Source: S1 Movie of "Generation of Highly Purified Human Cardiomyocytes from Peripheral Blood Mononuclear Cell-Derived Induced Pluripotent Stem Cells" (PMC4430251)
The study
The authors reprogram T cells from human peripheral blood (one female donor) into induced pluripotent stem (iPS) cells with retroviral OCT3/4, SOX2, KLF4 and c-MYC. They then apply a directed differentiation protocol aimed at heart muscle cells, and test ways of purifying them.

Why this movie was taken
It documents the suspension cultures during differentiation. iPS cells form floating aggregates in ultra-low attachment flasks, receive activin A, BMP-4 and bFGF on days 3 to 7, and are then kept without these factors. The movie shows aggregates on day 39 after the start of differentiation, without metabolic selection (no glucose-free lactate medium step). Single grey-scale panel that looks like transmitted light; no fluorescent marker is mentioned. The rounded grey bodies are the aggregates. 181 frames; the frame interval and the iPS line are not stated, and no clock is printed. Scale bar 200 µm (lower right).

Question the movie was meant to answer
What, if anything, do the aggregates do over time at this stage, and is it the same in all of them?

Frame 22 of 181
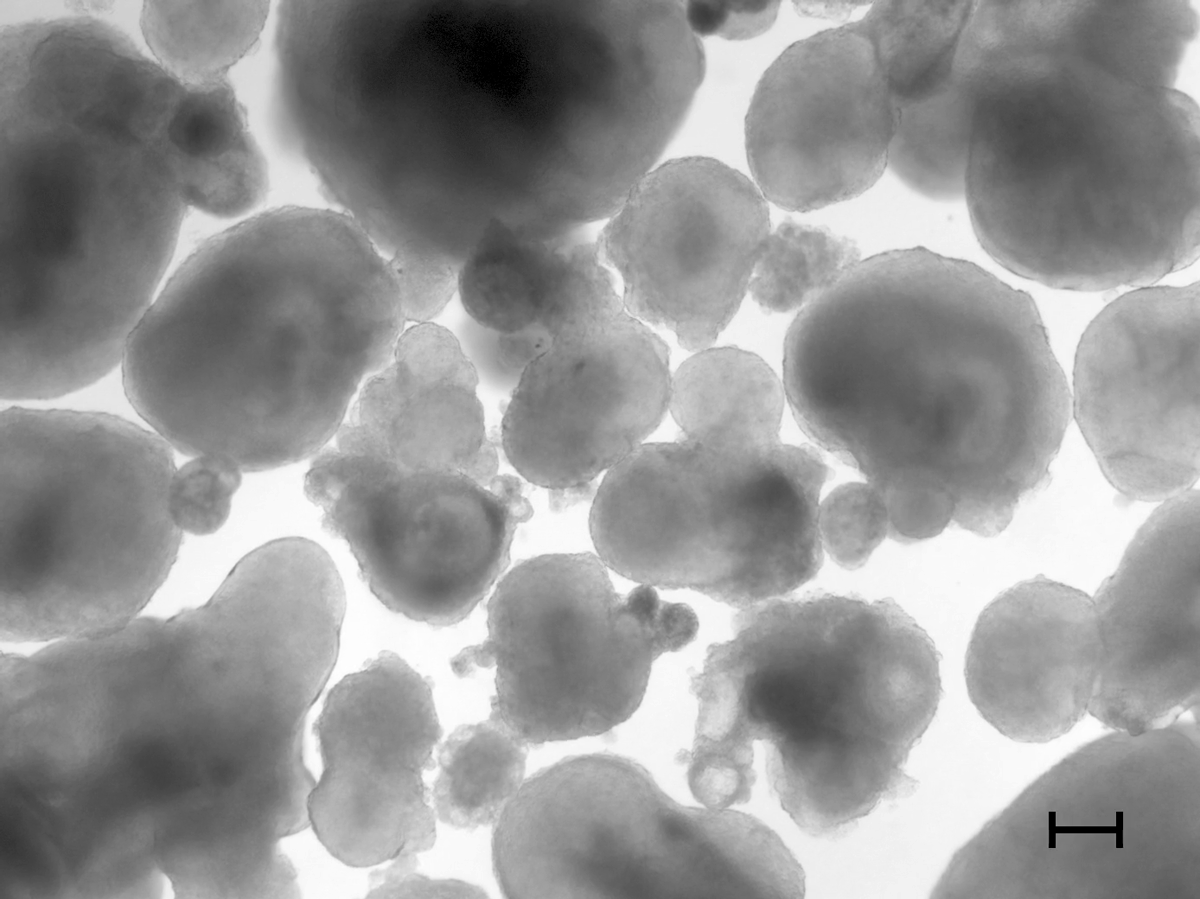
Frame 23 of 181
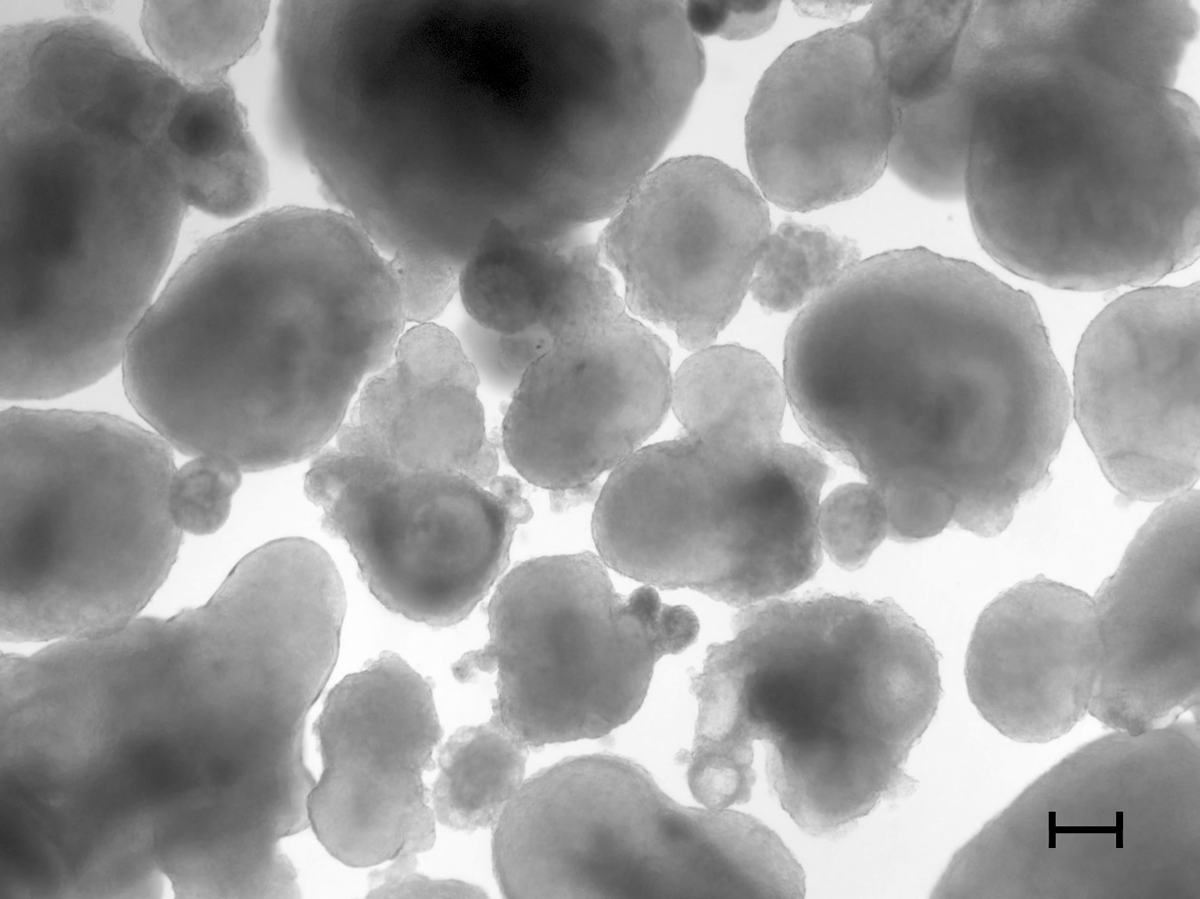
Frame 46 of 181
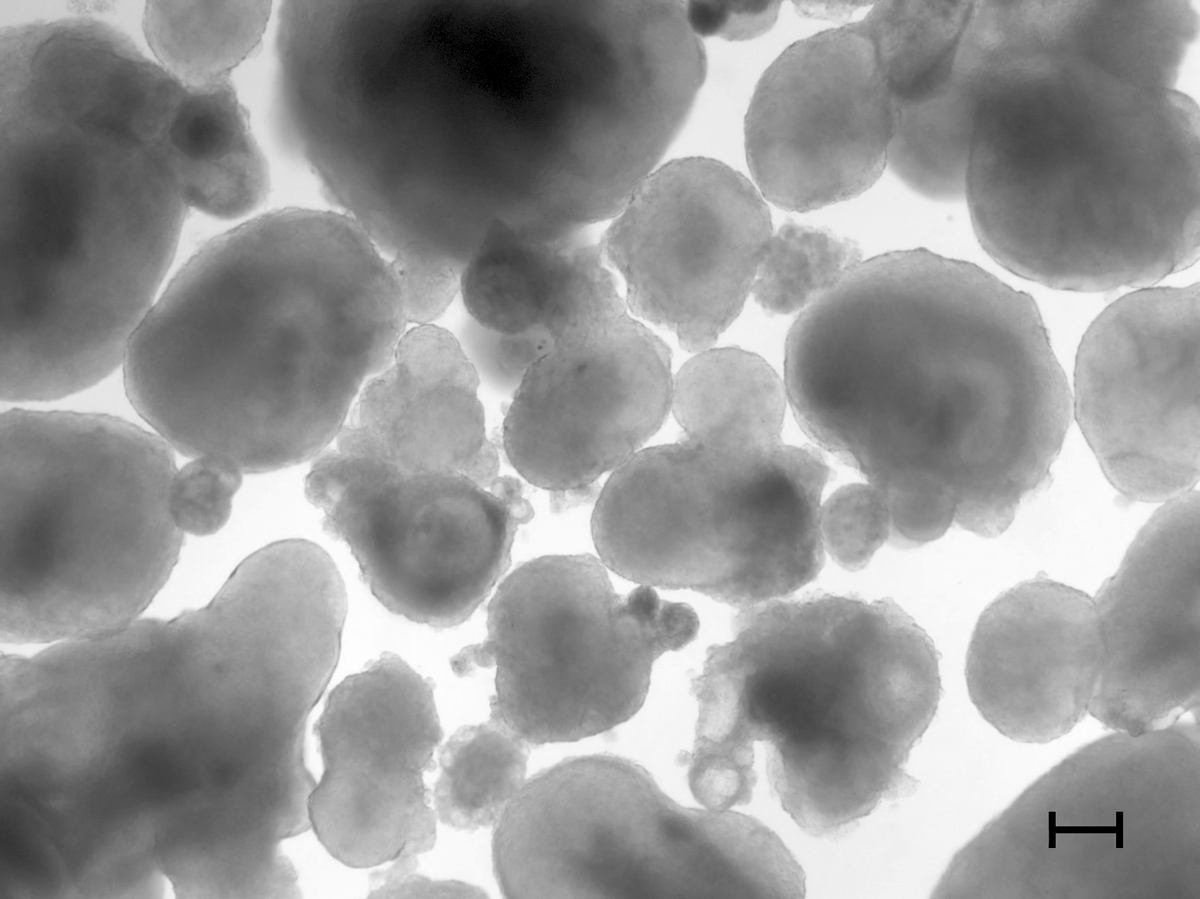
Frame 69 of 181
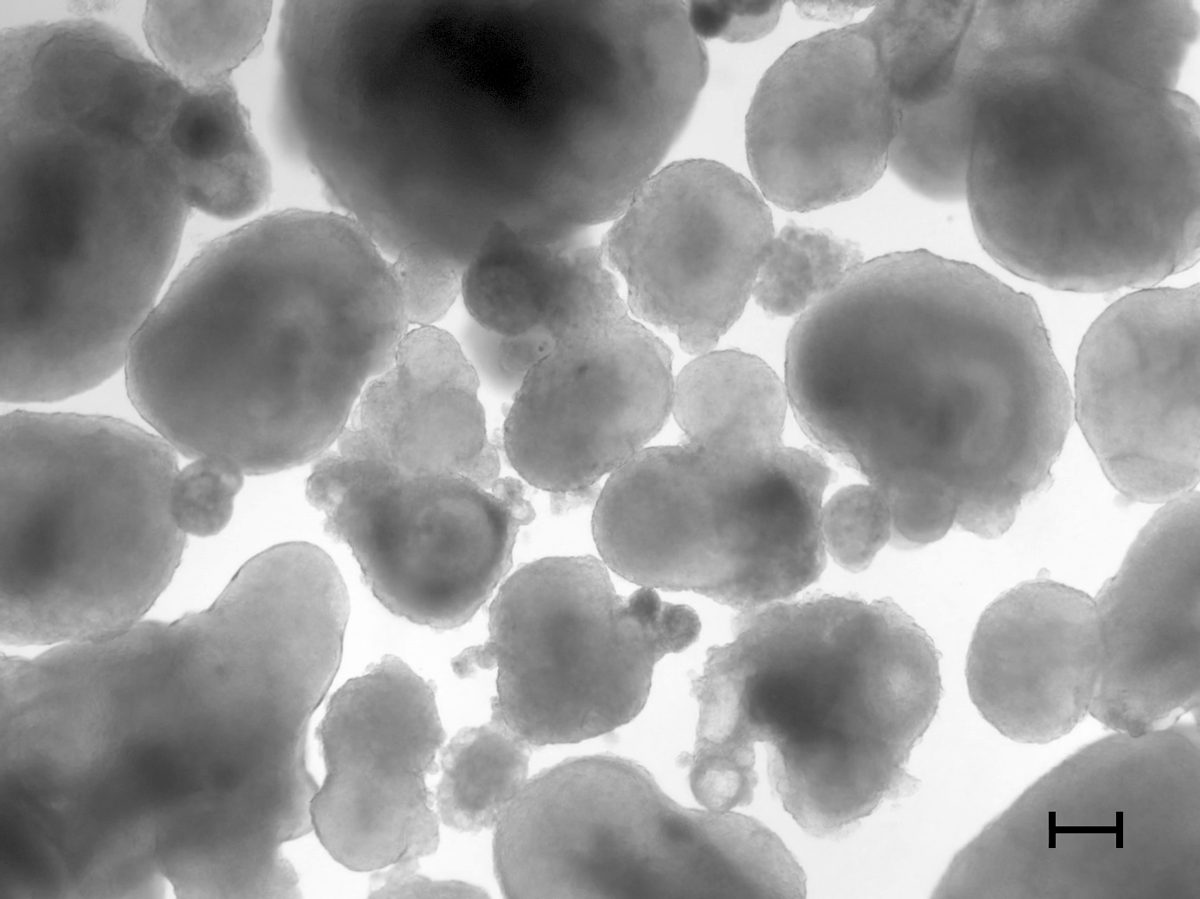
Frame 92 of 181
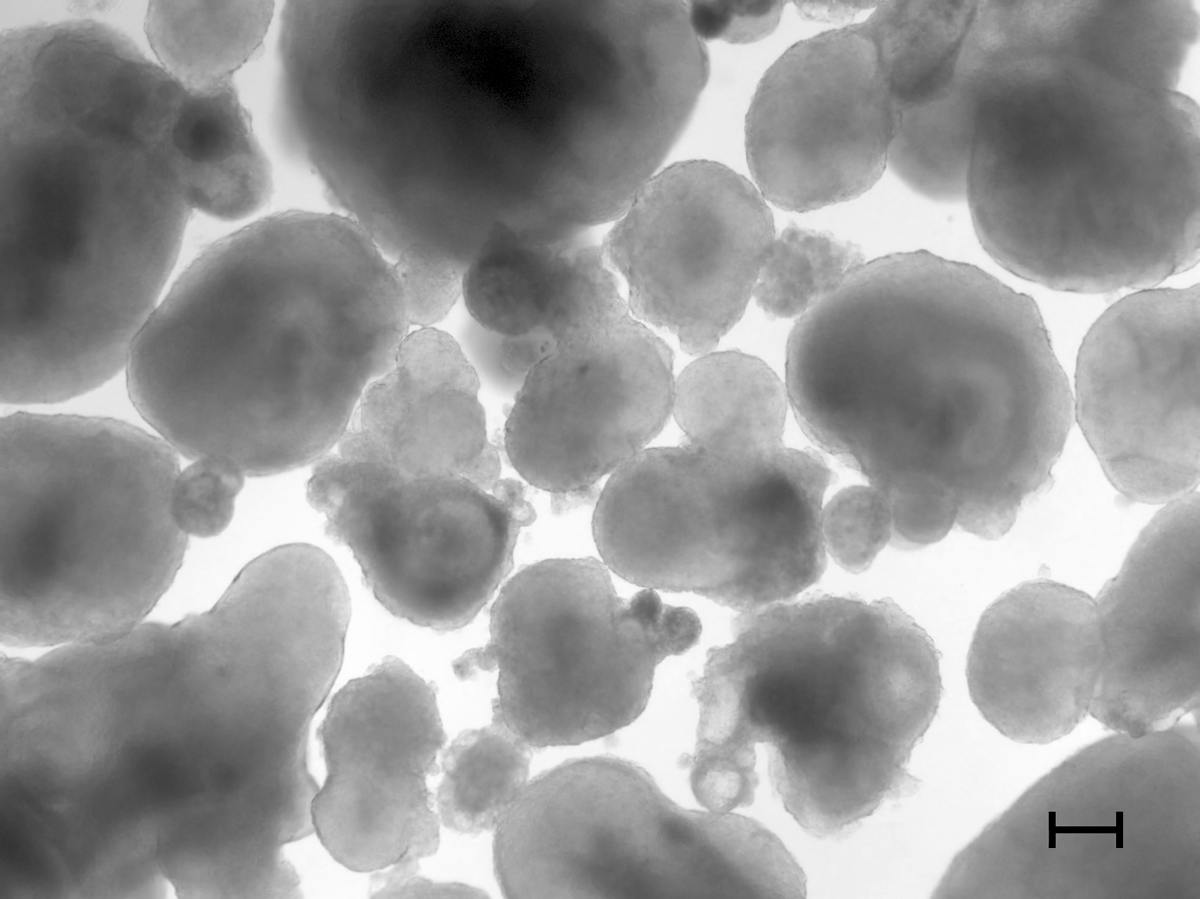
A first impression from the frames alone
One bud keeps time while several other aggregates slow. In the frames, as timed in the notes, the bud beats at about 22, 53, 84, 115, 147 and 178, so its intervals stay at 31-32 frames. Over the same span the central aggregate's interval grows from 21 to 28 frames, the budded one's from about 30 to 36, the edge pair's from about 55 to 64 and the upper oval one's from about 45 to 51. The steady bud acts as an internal clock and argues against dropped frames or a changing frame rate. Known: cooling usually slows spontaneous cardiomyocyte beating. Inference: uniform cooling should have slowed the bud too, so pacemakers may differ in temperature sensitivity, or something local (oxygen, pH, calcium load, light, stretch) slows some tissues and spares others.

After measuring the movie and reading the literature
One beating bud stays steady while others slow
In a dish of lab-grown human heart-tissue clumps, all nine other clumps that could be timed beat more slowly by the end of the film, by unequal amounts, while one small bud hardly slowed, but a second film shows clumps almost as even for five beats that then slow, so the bud is not shown to be a special pacemaker.

What is untested comes first: the cause. The film has no clock and no temperature or gas record, so only relative rates are seen.

The movie shows many heart-tissue aggregates contracting independently. I measured motion across the field and timed beats to a fraction of a frame. Ten bodies gave at least two intervals. The small dark bud beats at frames 21.6, 52.2, 83.5, 113.6, 145.5 and 177.5, at intervals of 30.1 to 32.0. The nine others all have positive slopes, though the upper oval is irregular and two bodies have only two intervals. Interval growth reaches 32% in the fused body, 21% in the budded, 16% in the mid, 10.5% in the left-middle and 42% in a blurred body. In the five others with enough beats, slowing passes a permutation test, 5 of 5.

The bud's own change (+4.5%, p = 0.11) is neither clear slowing nor proven constancy. Its slope lies about three or more standard errors below four bodies, but only 2.4 below the dark body, and the left-middle body has no error estimate. It was chosen as the lowest of ten, so it may be the tail of a continuum. Shared frames exclude a changing frame rate as the cause of the difference.

The day-26 suspension movie repeats unequal slowing: 10 of 10 bodies have positive slopes, and 2 of 10 are about as low as the bud. In 3 of 10, five intervals almost as even as the bud's (CV 3.1-4.0% against 2.7%) are followed by marked slowing. These are best windows picked from longer trains, and none is quite as even. Some groups instead resume after long pauses. Plated cultures show no marked slowing, 3 of 3, two of them by coarse timing.

Cooling is neither shown nor excluded. Contraction width stays flat in the fused body but lengthens in the left-middle and budded ones. A published fit (PMC10098744) implies similar fractional slowing well above a common stop temperature, but not near it. Size and position were not tested.

The source paper cites the film only for beating; the passages, Figs 2-6 and the yield tables contain no aggregate timing. The nearest paper opened, PMC6403385, already reports variable aggregates that are very sensitive to their surroundings. What is left is simultaneous unequal drift in one field. I favour unequal drift of separate pacemakers, with the bud at the low end (about 60%). Longer films at controlled temperature and gas would decide.

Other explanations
(1) Lasting difference in pacemaker sensitivity to uniform cooling: about 20%. For: PMC10098744 finds widely differing temperature coefficients among 11 groups. Against: its fit f = a(T - T0) with T0 20.7 +/- 2.7 C implies, well above T0, similar FRACTIONAL slowing in all groups (my inference); but near T0 a spread of 2.7 C could produce large differences, so this is weak. Contraction width is mixed evidence: fused flat (2.8-3.1 frames) while its interval grew 32%; mid falls 4.4 to 3.6; bud falls 3.0 to 1.9; smooth flat; but left-middle rises 3.67, 3.86, 3.94, 4.05 (+10%, as its interval +10.5%) and budded rises 3.6 to 5.6. Resolution is 2-5 frames, so cooling is not ruled out. (2) Local oxygen, nutrient or pH difference: about 15%. For: the bud lies at a gap, and large cardiac spheroids can have ischaemic cores (PMC10865285, abstract only). No test of slope against size or position was run. (3) Bud passively moved by its host: about 3%; motion z is up to 94 in the bud and mostly below 15 in the host, and the bud changes shape and darkness. (4) Frame-rate or dropped-frame artefact for the DIFFERENCE: about 1% (ratios change within shared frames). An unsteady frame rate could still change all absolute slopes. (5) Reader mis-timing: only the upper-oval label.

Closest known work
Nearest: PMC6403385 (opened, passages): hiPSC-CM aggregates whose intervals vary considerably between aggregates and are extremely sensitive to temperature, pressure, oxygen and ions. Same: this class of variability. Left as new: simultaneous unequal slowing of 10 bodies in one field, with one nearly steady. PMC10098744 (opened, passages): beating slows on cooling with widely varied coefficients in 11 groups; differs: separate plated samples under controlled temperature, not simultaneous. PMC8178324 (opened, passages): video interbeat intervals of hES and mouse clusters, CV per cluster; no drift comparison seen in the passages. PMC4710702 (opened, passages): EB beating frequency consistent over 4 weeks; not short-term drift. PMC6773847 (opened, one passage): EBs recorded at controlled 37 C. PMC10865285 (abstract only).

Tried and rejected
Frame-rate drift or dropped frames as cause of the difference (rejected: ratios change in shared frames). Passive motion from the host. Exactly constant bud (not established: +4.5%, p = 0.11). Contraction width as a case against cooling (withdrawn: mixed, left-middle and budded lengthen). Edge pair's last width (8.4 frames) was not used; contamination by neighbours is suspected, not tested. A special pacemaker (not supported, not excluded). S2 c1 and three call-12 groups that resume after long pauses have mixed signals and run against a universal slowing. Not run: a direct slope-difference test, slope against size or position, sub-frame timing of S3/S4.

